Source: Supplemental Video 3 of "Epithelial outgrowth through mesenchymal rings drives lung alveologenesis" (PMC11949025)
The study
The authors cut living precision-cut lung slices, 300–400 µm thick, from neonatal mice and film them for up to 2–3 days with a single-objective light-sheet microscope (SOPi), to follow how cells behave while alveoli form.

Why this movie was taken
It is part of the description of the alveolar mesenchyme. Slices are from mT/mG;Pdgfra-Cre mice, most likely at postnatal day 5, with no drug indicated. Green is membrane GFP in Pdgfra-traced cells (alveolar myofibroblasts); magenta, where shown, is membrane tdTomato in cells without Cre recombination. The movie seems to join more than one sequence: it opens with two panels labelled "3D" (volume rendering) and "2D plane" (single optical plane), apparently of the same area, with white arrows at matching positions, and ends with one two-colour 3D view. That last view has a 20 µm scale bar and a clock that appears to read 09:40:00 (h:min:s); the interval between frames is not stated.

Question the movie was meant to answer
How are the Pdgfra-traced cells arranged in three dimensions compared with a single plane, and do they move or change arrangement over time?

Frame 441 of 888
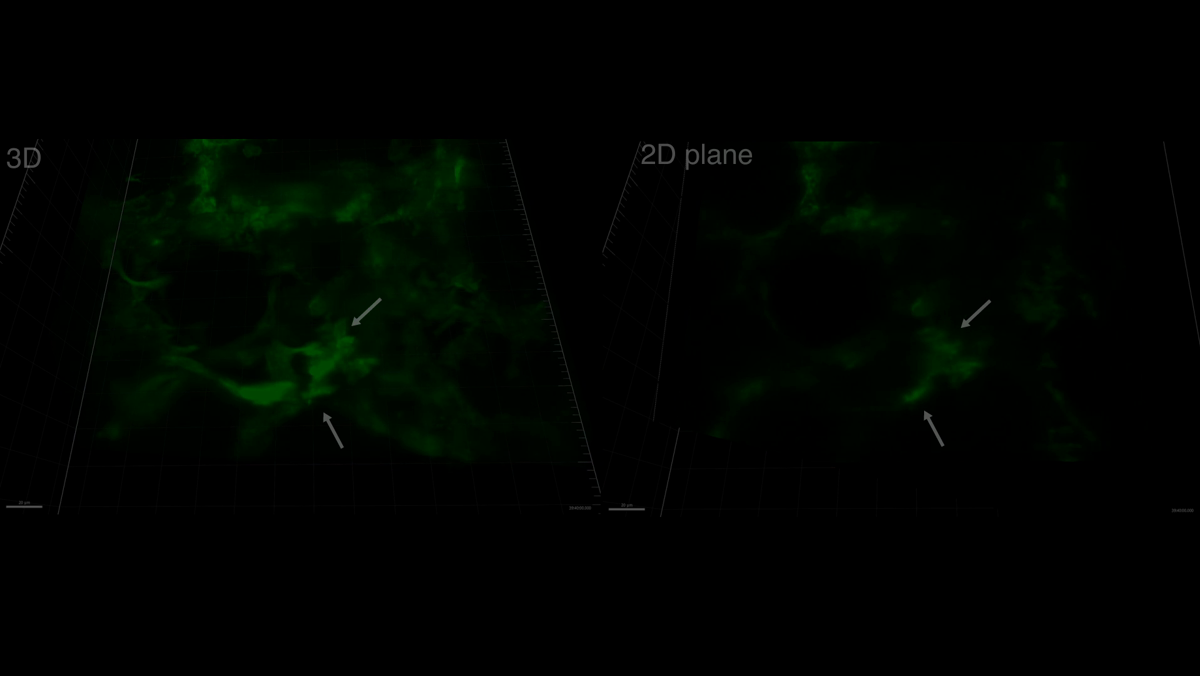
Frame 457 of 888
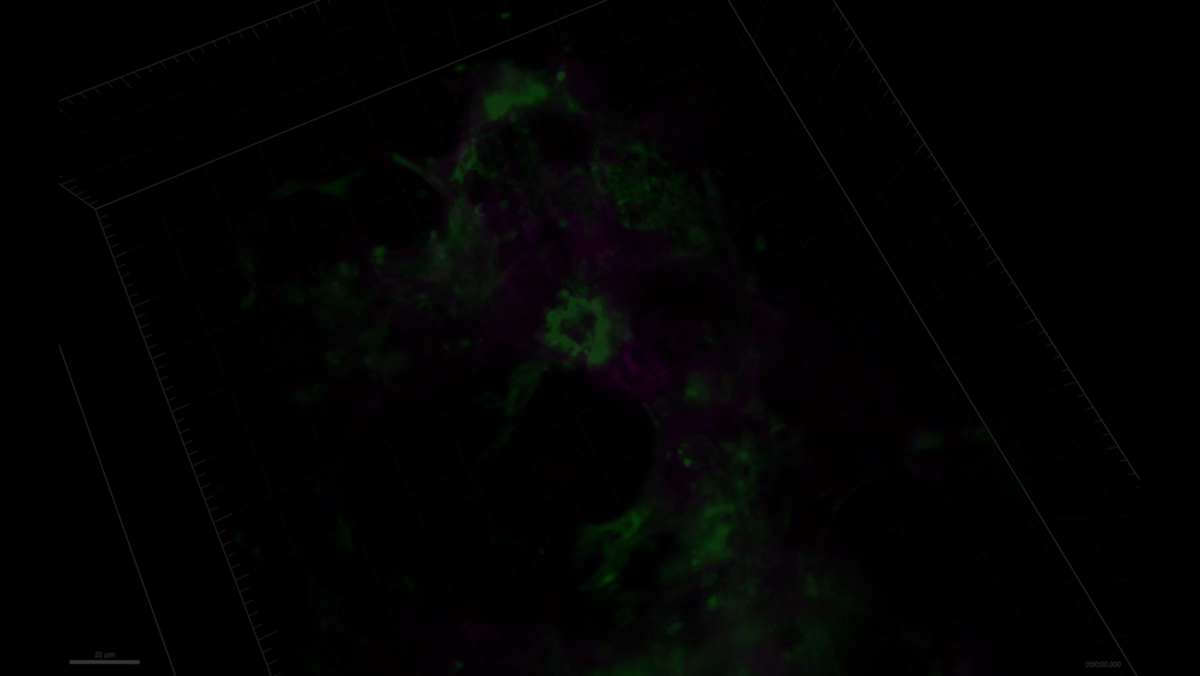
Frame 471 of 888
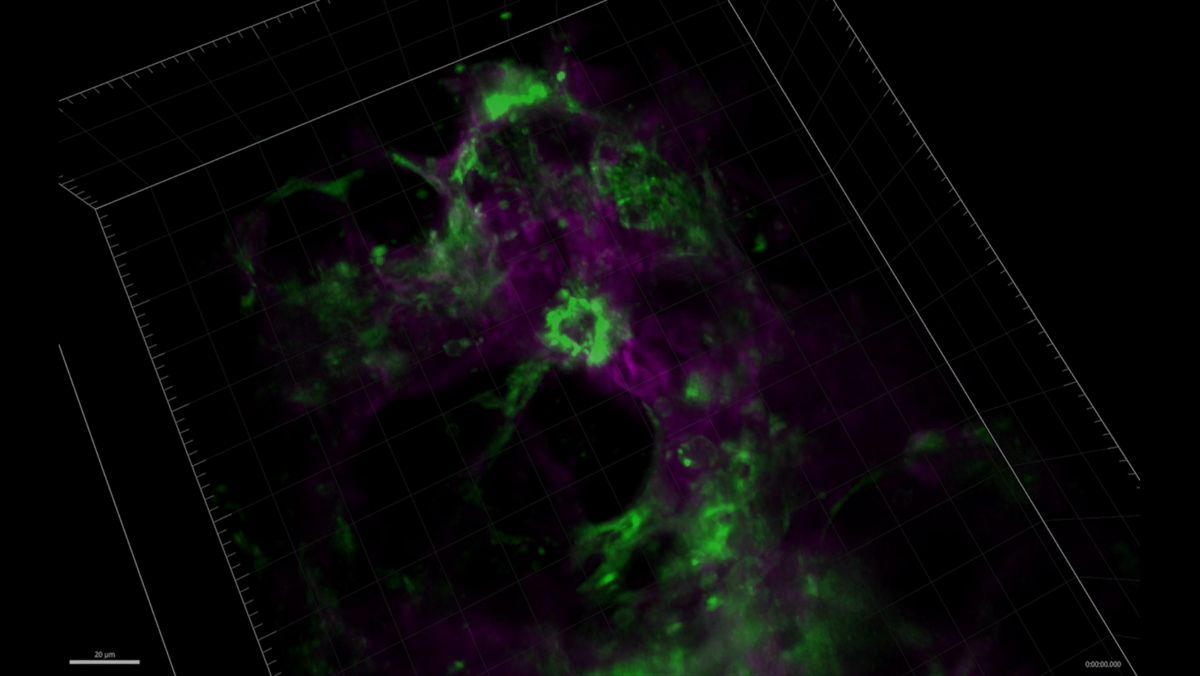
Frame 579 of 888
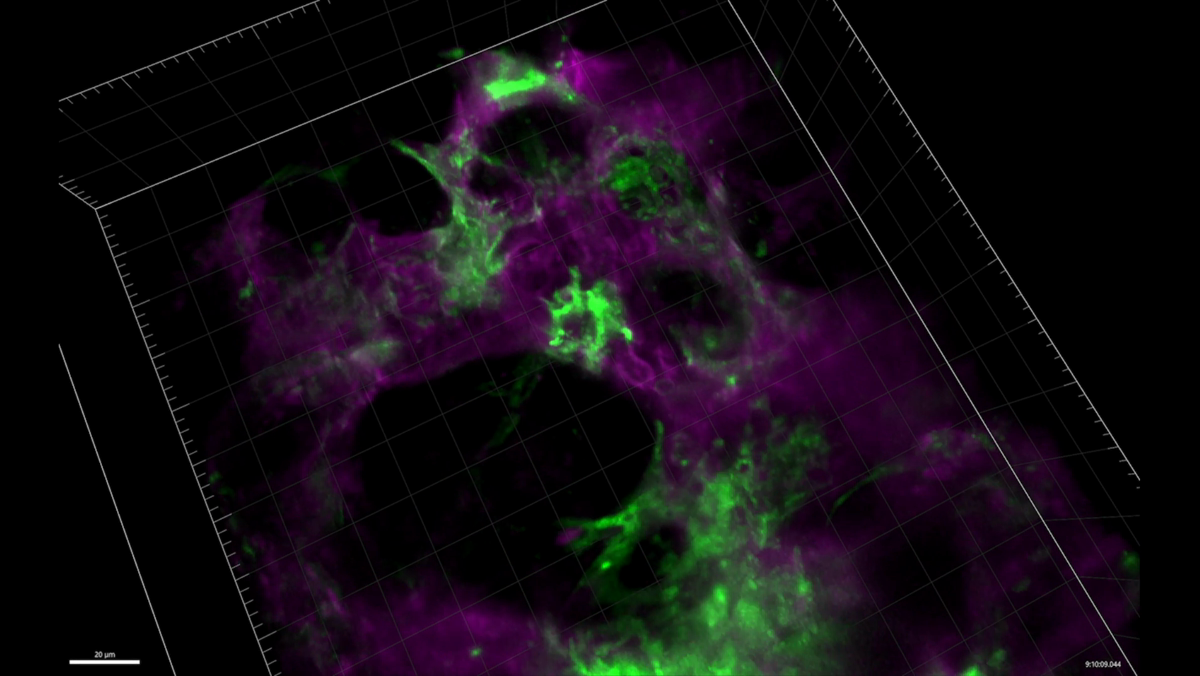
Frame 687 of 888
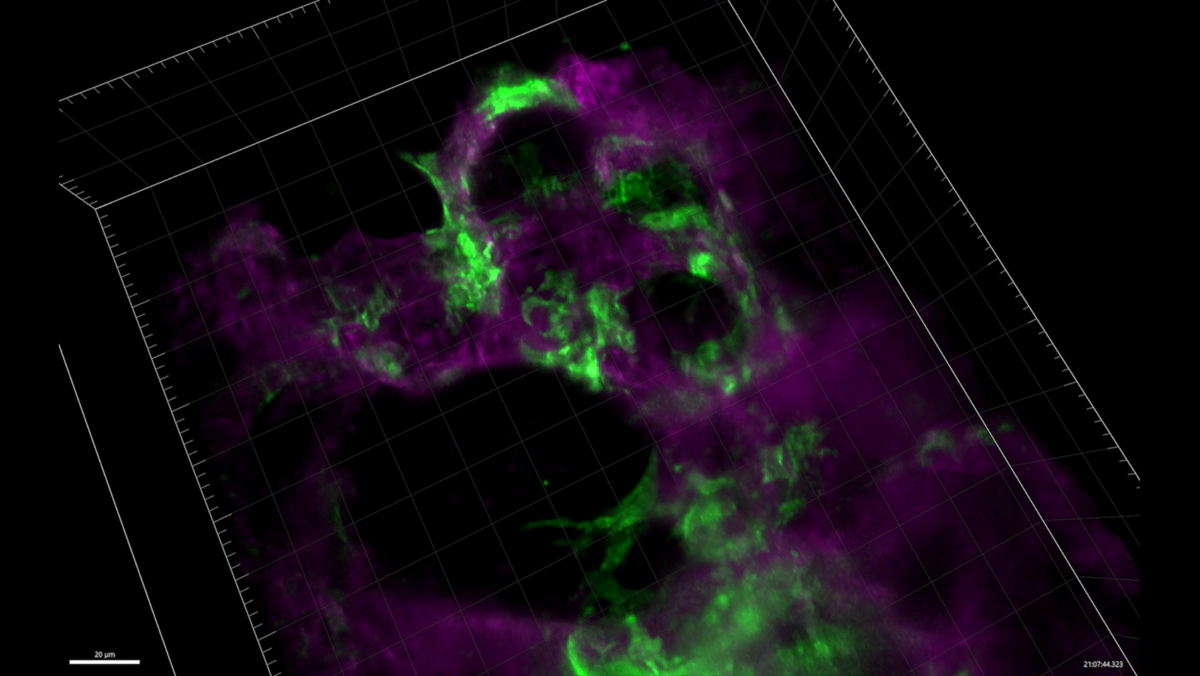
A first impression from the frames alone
A closed myofibroblast ring opens outward into a branched network instead of narrowing. The frames show a smooth collar about 20 µm across that becomes uneven and spiky by frames 562-579. It sends a process toward the neighbouring patch by about 611, then loses its original centre and spreads in the same place. From other work, such rings are expected to hold or narrow an alveolar entrance by actomyosin tension. Protrusion comes before the centre is lost, which suggests the cells give up ring cohesion for protrusive spreading rather than being pulled apart passively. This could be normal turnover of entrance rings, release of tension after slicing, or a collar around a vessel loosening. A depth shift could change how much of the ring is seen, but it explains a branching, bending tip poorly.

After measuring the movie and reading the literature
A lung cell ring sprouts arms and widens
In one living slice of newborn mouse lung, a compact ring of fibroblast-type cells grew uneven, sprouted arms and became somewhat wider over 40 hours without clearly losing its dark centre, an event that the source paper itself pictures.

Only one ring in one rendered view could be measured, and the deciding tests (re-slicing the volume, a tension or F-actin reporter, more rings) cannot be run. The first reader's main claim, that the ring loses its centre because cells give up cohesion to protrude, does not hold.

What is seen: at time 0 a Pdgfra-traced collar about 20 µm across sits in the septum above a large airspace. A blunt arm leaves its lower right side at about 6-7 h, others leave the top at 8-9 h, and an upper-left arm grows long by 11-13 h and bends into a crescent by 18-21 h. The outline becomes ragged: unevenness rises from 0.09 to above 0.3, and ridge radius from 6.7 to about 8.2 µm. Solidity falls from 0.73 to 0.38 by 15 h. Tissue near the ring moves by no more than 2.1 µm.

What speaks against the finding: after correcting for dimming, the core stays dark (0.34 of ring level at 0 h, 0.38 at 20 h, 0.25 at 38.6 h) and most of the circle stays bright (0.80 or more), a combination found at 0-3.3% of random bright places. My earlier fixed-threshold result, coverage falling to 0.46, was mostly dimming. At fixed threshold the hole opens at about 6.4 h, when the first arm appears, so no order of events is established. Outer radius dips by under 10% at 4-9 h before it grows, so brief narrowing is possible. The initial smoothness is partly clipping and haze: the same treatment of later frames restores much of it. Neighbouring lumens deepen in the same hours, which a depth shift or clearing of overlying material would also give. Continuous bending of single arms argues that not everything is optical.

Cause is untested. Active protrusion, stretching, and respreading of a few cells after slicing all remain.

The authors already show this. Figure 4E is this ring, with the arms and crescent; its legend speaks of cells forming ring structures and of gradual contraction, and the text of migration around the ring scaffold. The crescent fits that. Figure S4 shows live P10 and P14 stills without ring diameters. No other movie is a live Pdgfra recording, so repetition is 0 of 5 testable. Myofibroblast extensions forming a network are known from fixed lung (PMC7217702).

What is left is small: the example ring printed under 'gradual contraction' ends wider, n = 1 of 1, in projection. It needs the raw volume and many rings before it counts.

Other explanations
(1) Depth shift, clipping and clearing of overlying material: about 30% as main cause, and very likely a contributor. For: clip-and-blur control restores much of the smoothness; rendered lumens nearby deepen (right alveolus 34 to 574, top alveolus 4 to 1004 µm2 at <45 grey); a fibre over the airspace fades; another patch goes from haze to fibres (HF ratio 0.116 to 0.222). Against: single arms lengthen and bend for over 10 h; blurring late frames does not restore the initial radii. Not excludable without the volume.
(2) Passive stretching by opening airspaces: about 10%. For: same hours as lumen enlargement, ring widens. Against: arms point several ways; little tissue movement.
(3) One or two rounded cells respreading after slicing instead of a multicellular ring: not separable from the best reading (perhaps 30% within it). For: 20 µm size; tdTomato over the centre at 0 h, though green bleed-through inflates this. Against: paper states 3-5 cells per ring.
(4) Vessel collar: under 5%, no marker.
(5) Cell death: unlikely, signal recovers.

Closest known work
Nearest: PMC11949025 (source, opened): same ring, Fig 4E. Left over: only that this example ring ends wider, not narrower.
PMC7217702 (passages read): myofibroblasts send out cellular extensions to form a network, with Vangl2-dependent migration; fixed lung and cultured cells, no live ring.
PMC6414680 (passages read): live lung slices, epithelial behaviour; no myofibroblast ring in the passages found.
PMC12148055, PMC10987733, PMC10912381 (openings only): later myofibroblast loss, or contraction around sacs; different events.

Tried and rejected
Rejected on re-check: 'the wall breaks up and the centre is lost', which rested on fixed thresholds and failed when normalised. 'Protrusion precedes loss of the centre': order not established. 'Does not narrow': replaced by early dip then widening. Closed-hole area as a trend: jumps with threshold. Sector reach: drops out when the wall dims, so no tip speed. Top patch as a still control: not clean, its solidity rose 0.17 to 0.37 and radius of gyration fell 14.6 to 12.1 µm at the 50% cut. First phase-correlation run failed, redone. A cluster in sequence 1 grows a long process into an airspace, then fades: a different geometry, not counted. Splices: none within the sequence, only hold and duplicate frames.

